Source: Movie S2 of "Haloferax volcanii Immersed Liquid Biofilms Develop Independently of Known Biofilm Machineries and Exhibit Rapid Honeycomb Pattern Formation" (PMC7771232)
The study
The authors pour stationary-phase liquid cultures into petri dishes, leave them still at 45°C for about 18 h so that a biofilm forms within the liquid, near the dish bottom, and test which genes and conditions affect the biofilm and its behaviour when the lid is taken off.

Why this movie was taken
It follows one whole dish at macroscopic scale, to look at the biofilm's organization in the liquid after lid removal. The strain is not stated (probably wild type, H53), nor is the exact moment of lid removal. Ordinary colour camera, no fluorescent marker; the cells' pink-orange comes from carotenoids, and stronger colour likely means denser cells. Left: whole dish, 10 cm across, scale bar 10 mm. Right: 2.5x enlargement of the boxed area; its bar is labelled 25 mm, which does not fit the enlargement (about 4 mm expected). Printed clock 00:00 to 02:28 min; played at 15x.

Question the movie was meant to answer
Does the biofilm's shape or position in the liquid change over these minutes, and if so how, where and when?

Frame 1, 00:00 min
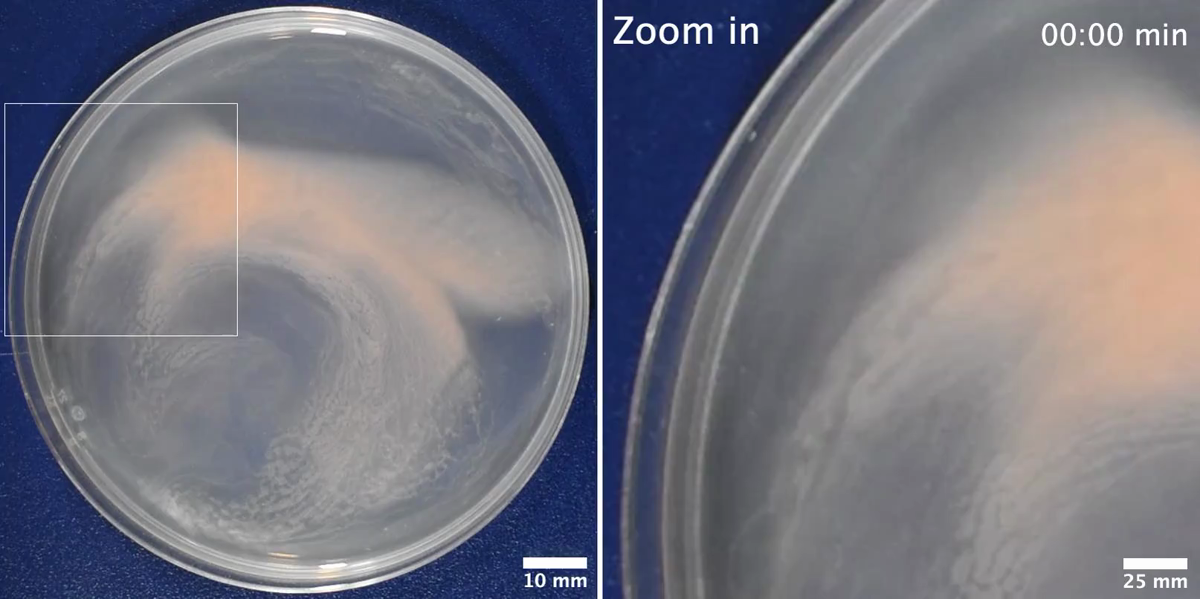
The dish holds a community of *Haloferax volcanii*, a salt-loving archaeon, poured as a stationary-phase culture and left still at 45°C for about 18 h. In that time cells gather into a loose layer suspended in the liquid near the dish bottom, rather than a film glued to plastic. Such layers are probably held together by weak cell-cell contacts and secreted polymers, so they can deform with the liquid. The cells' membrane carotenoids serve as a rough density gauge. Taking off the lid lets water evaporate, cools the surface and changes gas exchange; the experiment asks whether the layer then reorganizes, by cell behaviour, by liquid flow carrying the cells, or both.

At the start, the biofilm is already unevenly distributed. Cells appear most concentrated in a strongly pigmented bank inside the boxed area, which continues as an arc and a paler sheet toward the opposite rim. Thinner, finely clumped and streaked material curls around a sparse centre, probably recording earlier swirling, perhaps from moving the dish. In the enlargement, the dense bank is smooth with diffuse edges and shows no regular pattern, while the thinner flank is already streaked. One frame cannot show whether the biofilm is moving, and the time since lid removal is unknown.

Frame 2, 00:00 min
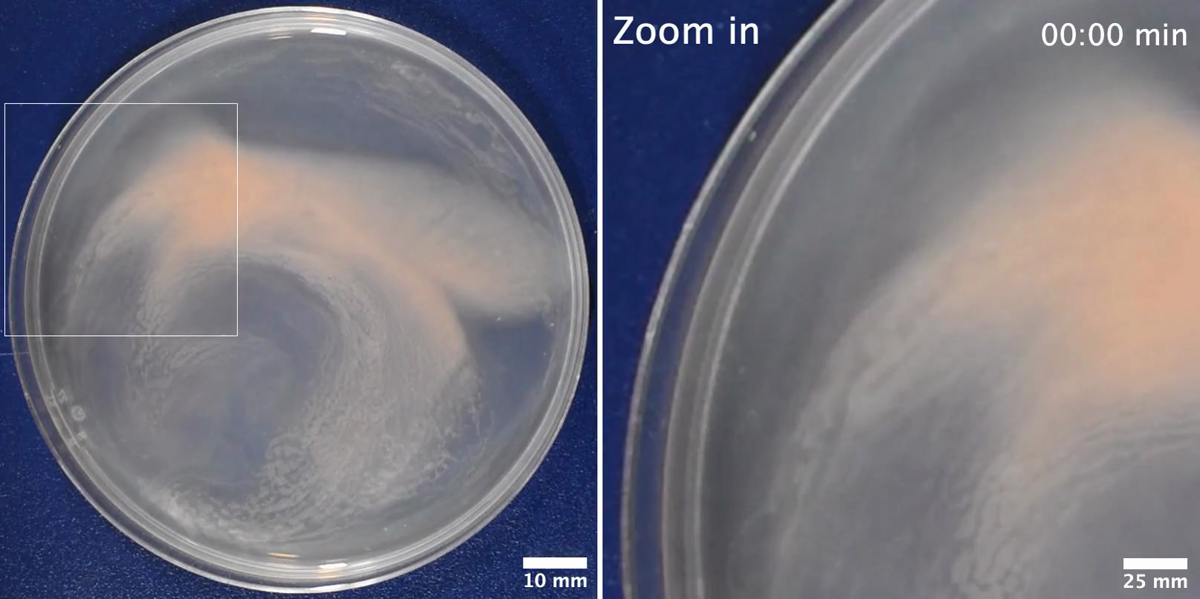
The biofilm has not visibly reorganized: the dense bank, the paler sheet reaching the opposite rim and the clumped streaks around the sparse centre keep their shapes and positions. The clock still reads 00:00, so, if it is running, less than a second has passed.

This stillness argues against fast sloshing or swirling of the liquid at this moment, since such a flow would probably displace the loose layer even in so short a time. It fits the idea that the streaks record earlier motion, but it cannot exclude slow drift. Nor does it test cell behaviour: *H. volcanii* is known from other work to swim at only a few micrometres per second, far too little to show at whole-dish scale here. Any response to evaporation, cooling or altered gas exchange is not yet visible, so this arrangement serves as the baseline for later change.

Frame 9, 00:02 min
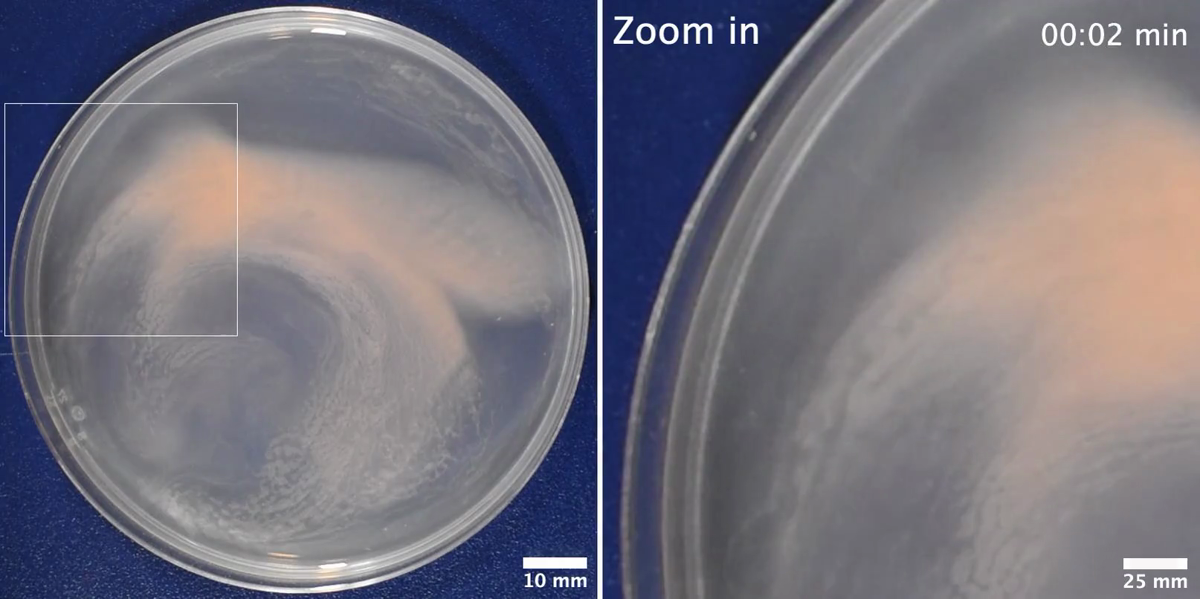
The biofilm holds its large-scale arrangement through the first two seconds on the clock, which is now clearly running. The dense bank, the paler sheet and the streaks around the sparse centre stay in place in the enlargement too, so any sideways drift is probably below about half a millimetre per second. Faint mottling along the bank's thinner flank is no stronger than frame-to-frame variation, so I would not call it a new pattern.

The bank looks slightly warmer in colour, but the tone shifts across the whole dish, suggesting a camera adjustment; cells could not make more carotenoid this fast.

If the lid has only just come off, this quiet is expected: heat conducts through only about half a millimetre of liquid in two seconds, and salt spreads far more slowly. Evaporation may already be making the surface brine cooler, saltier and heavier, but probably not enough yet to sink and stir the layer. That remains a guess.

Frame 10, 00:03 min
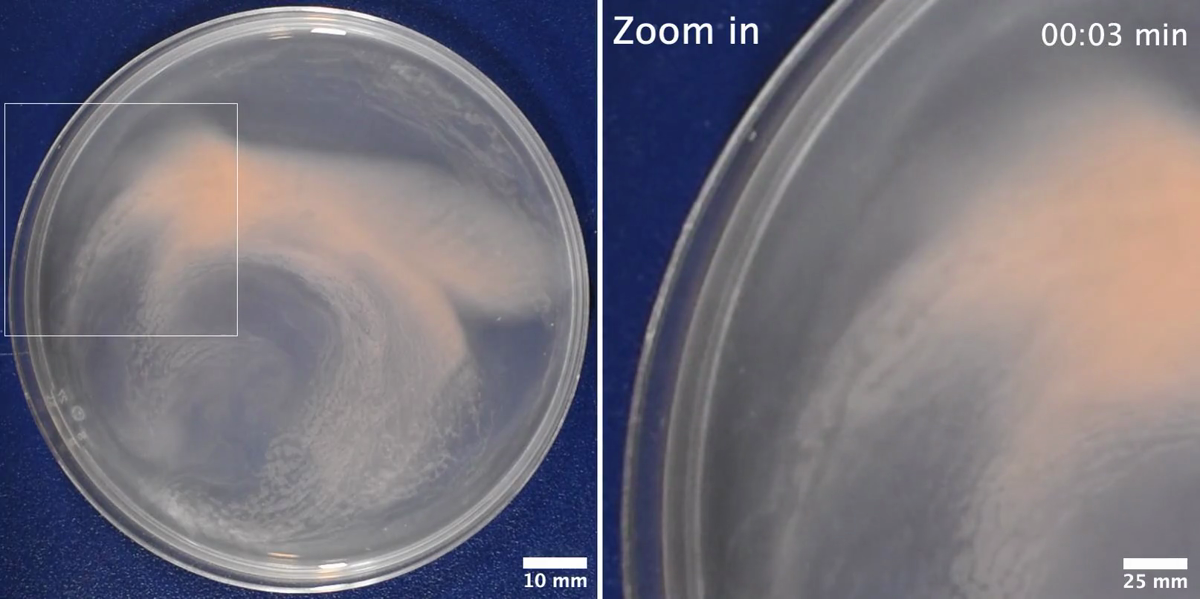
The biofilm still keeps its overall form. The dense bank, its diffuse outer edge and the paler sheet hold their positions through this further second, so there is no sign of bulk flow carrying the community across the dish.

The one place to watch is the thin flank of the bank, where small cell-poor gaps between the streaks look slightly crisper, and a faint dark line shows in the sparse liquid toward the rim. The main gaps were already there a second ago and have barely moved, so the cells are probably not forming a new pattern yet; slightly better contrast or compression could explain the difference. If the change is real, a local flow sweeping cells out of narrow zones is more plausible than swimming, since motile cells would cover only micrometres in this time. Gaps that persist, widen or multiply would support that; none has clearly done so.

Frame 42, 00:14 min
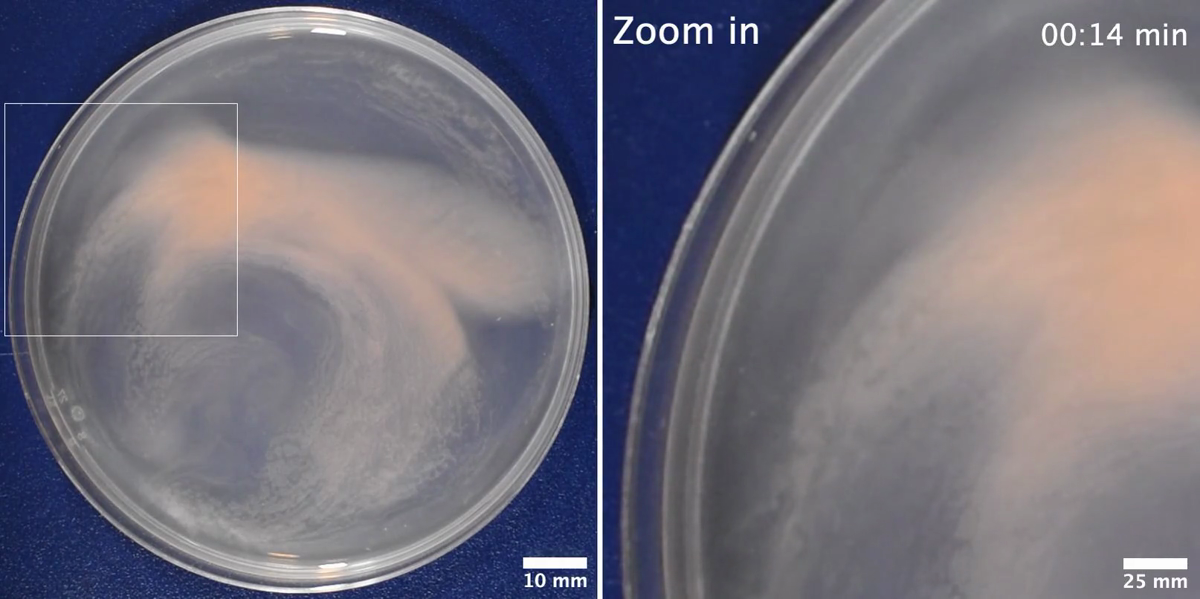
The biofilm is losing fine texture and creeping slowly while its large-scale form holds. The dense bank, the paler sheet and the sparse centre keep their outlines, but the streaks curling around the centre soften steadily, losing about a fifth of their contrast in 11 seconds. The clumped strands near the far rim and the dish rim keep nearly all of theirs, so the softening is probably real. On the bank's thin flank, the cell-poor gaps creep 0.3–0.4 mm along it toward the dense bank and grow fainter, and the sheet's tip draws about 0.2 mm away from the rim. The gaps neither widen nor multiply, so they look like old texture being smoothed rather than the start of a new pattern.

This creep is roughly 0.03 mm per second, about ten times faster than *H. volcanii* swims in other work (2–4 µm per second; PMC6509185), so slow liquid flow probably carries and shears the loosely joined clumps. Cooling could by now reach a millimetre or two down, making evaporation-driven convection plausible; residual motion from handling would look similar.

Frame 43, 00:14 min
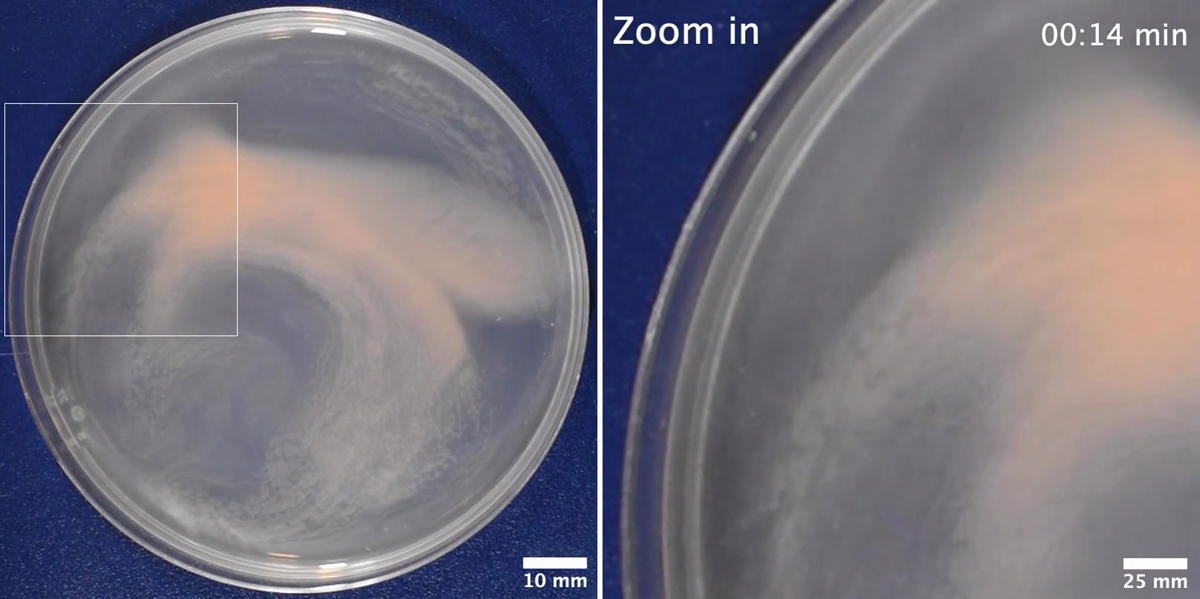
The biofilm did not visibly reorganize in this interval of less than a second: the dense bank, the paler sheet and the swirl around the sparse centre keep their positions. On the bank's thin flank, the cell-poor gaps and the outer edge look a little sharper in the same places; cells could not rebuild texture so quickly by swimming or regrouping, so this small gain is probably video sharpness.

The streaks around the sparse centre do not regain their earlier contrast with it. That makes their fading more likely to be a real smoothing of clumps than an effect of the video. The gaps on the flank also stay where the slow creep had brought them, which fits liquid carrying the layer gently. Clumps therefore persist through 14 seconds, but the old texture is weakening, and no new pattern has appeared. The slightly warmer tone probably reflects the image rather than added cells or pigment.

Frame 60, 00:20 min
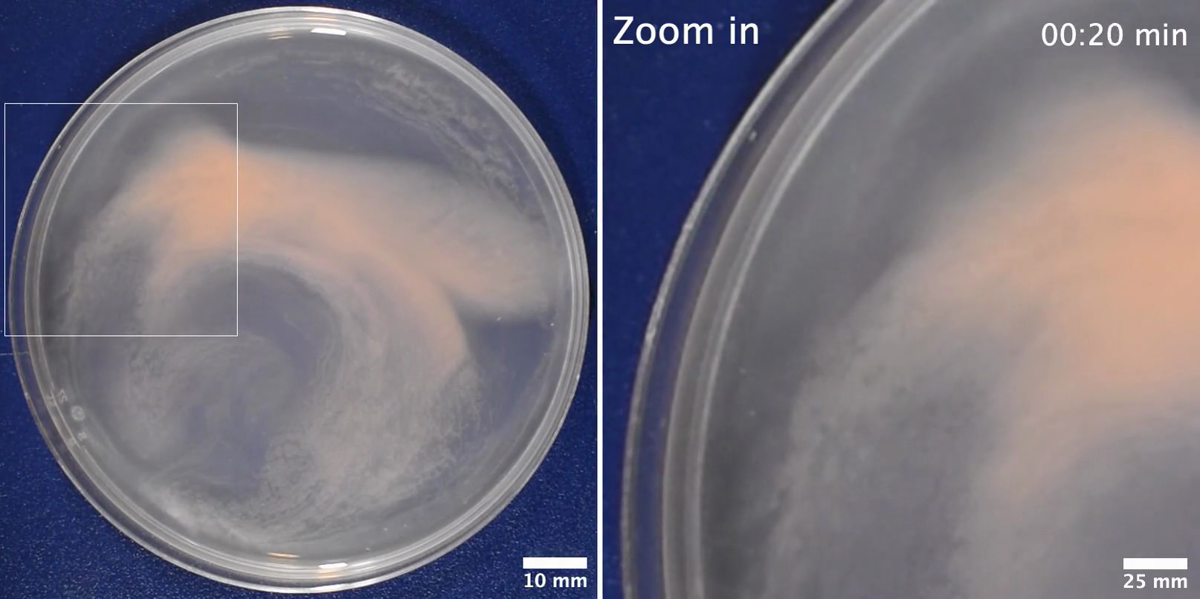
The biofilm keeps its overall plan, but the slow smoothing and creep continue: over these six seconds the dense bank, the paler sheet and the sparse centre hold their outlines while the streaks around the centre lose a little more contrast. On the bank's thin flank, small cell-poor gaps remain scattered along the outer edge without steadily widening, so the loosely joined clumps have not yet been rearranged into anything new.

The flank shifts by another 0.1–0.2 mm toward the bank, which brings its outer corner to about half a millimetre from its starting place. That is a drift of only about 0.02–0.03 mm per second, still beyond swimming, and the clumped strands near the far rim barely move, so the flow is gentle and not the same everywhere. If the lid came off near time zero, cooling may have reached about 2 mm deep, so convection could be starting above or within the layer without yet breaking it up.

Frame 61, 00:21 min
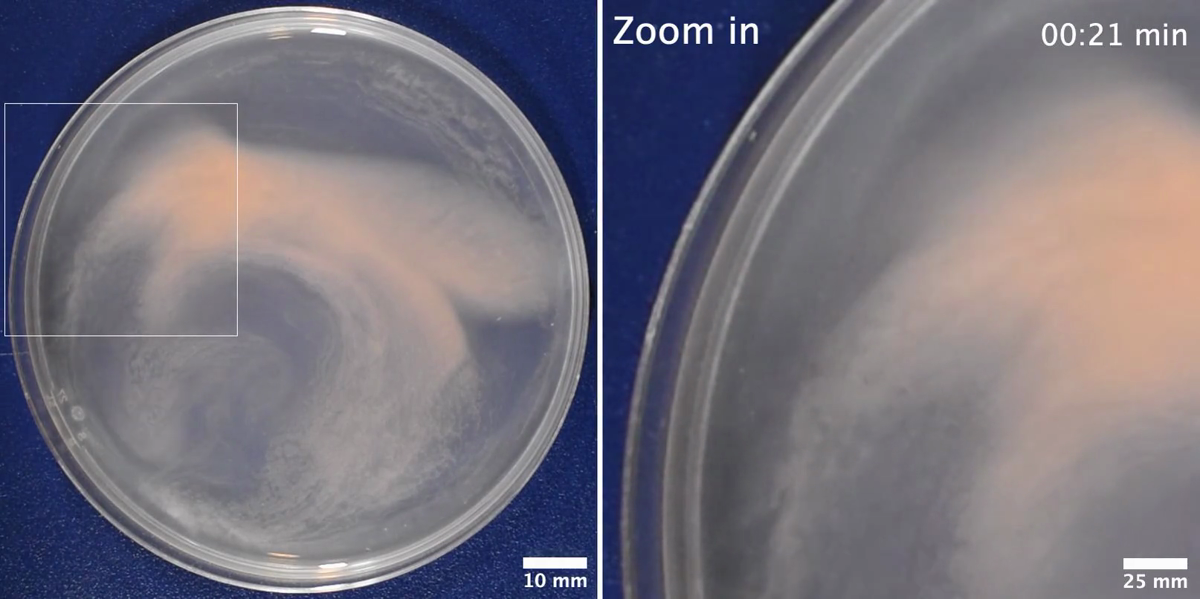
The biofilm did not visibly reorganize over this further fraction of a second: the dense bank, the paler sheet and the sparse centre all hold their outlines. The bank's thin flank looks smoother in places, but its most distinct cell-poor gaps are still there, within about 0.2 mm of where they were. Cells swimming a few micrometres per second could not fill millimetre-scale gaps this fast, and a flow strong enough to mix them away should also have shifted or smeared the gaps that remain. This small difference is therefore most likely a swing in video sharpness, unlike the steady fading of the streaks over the preceding seconds.

The clumped strands near the far rim are no more distinct than before, so nothing suggests that cells are being gathered there. Any convection started by cooling or evaporation has so far only nudged and smoothed the layer; it has not opened gaps in it.

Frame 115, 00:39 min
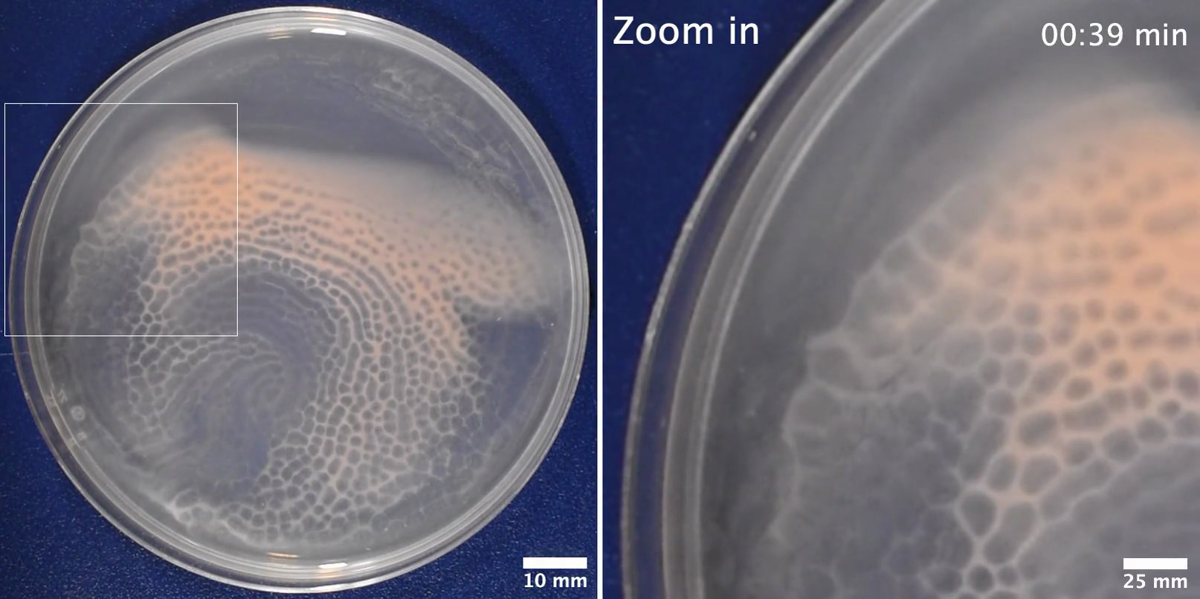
The biofilm is now reorganizing into a honeycomb: its cells are packed into connected walls around cell-poor compartments about 1–3 mm wide. Small gaps open from about 00:24 and are clear by 00:27 on the thin flank and in the thin material beyond the sparse centre. More then open in rows along the old arcs, and the pattern reaches the dense bank by 00:33–00:36 and much of the sheet, including its far tip, by 00:39. Many gaps widen and round up until only narrow walls separate them, while the sheet's outer margin stays smooth and the overall outline holds. Cells are therefore being redistributed locally.

Gaps reaching about 1.5 mm across within 10 seconds imply roughly 0.1 mm per second, far too fast for swimming or growth. Convection is the likeliest driver: evaporation would make surface brine cooler, saltier and heavier, and where it sinks and spreads near the bottom it would push cells aside into walls. The flow itself is not visible. Thin regions may pattern first because they hold fewer cells to displace, and old streaks probably guide the rows.

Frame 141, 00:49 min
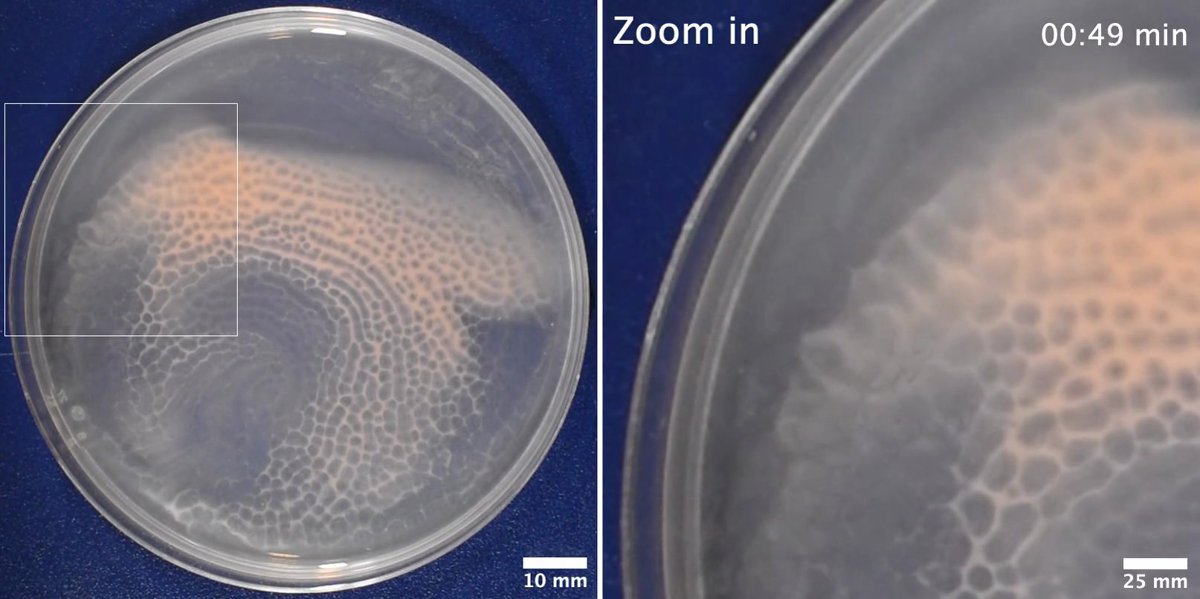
The honeycomb is now in two states at once: still spreading in the sheet, but loosening where it formed earliest. Gaps reach farther into the sheet's smooth outer margin, so cells there are still being pushed into walls. Over the same ten seconds, walls on the thin flank gradually grow broader and fainter, and fine arcs in the sparse centre weaken. Along the bank's outer edge the pockets lengthen toward the rim, so that their side walls become ridges, and the edge advances by about 0.3–0.5 mm. Because nearby walls around the sparse centre stay crisp, video sharpness alone is an unlikely explanation.

Most inner compartments keep their neighbours and places, so the pattern is not drifting as a whole; the stretching at the edge suggests a local rimward flow. If convection built the walls, liquid converging there must turn upward, and it may now be lifting cells out of them and spreading them, thin walls first. Sideways collapse or weakened cell-cell contacts could look the same from above, and upward transport is not directly visible.

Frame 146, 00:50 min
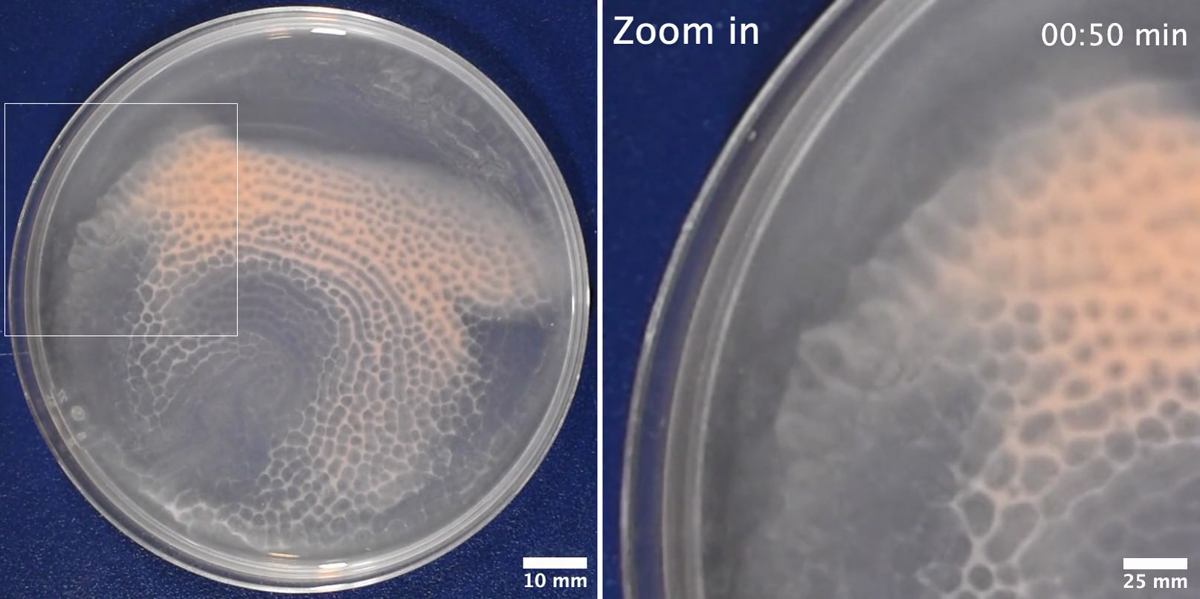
The honeycomb holds its form over this roughly one second: compartments in the dense bank and around the sparse centre keep their neighbours, sizes and positions. That is expected even if flow continues, because cells carried at about 0.1 mm per second would move only about a tenth of a millimetre.

The ridges along the bank's outer edge look crisper and clearly separate scalloped, cell-poor pockets. Cells could not rebuild walls this fast, so this is a gain in video sharpness, and it shows that these walls have been stretched toward the rim rather than lost. The thin flank's interior has not regained distinct walls, however, and its haze beside sharp neighbouring compartments still fits cells spreading out of the walls, perhaps lifted by rising liquid. Gaps in the dense bank grow slightly fainter even as the image sharpens, so cells are probably starting to veil them too. The bank's warmer colour accompanies a tone shift across the dish, so it does not show that cells are concentrating there.

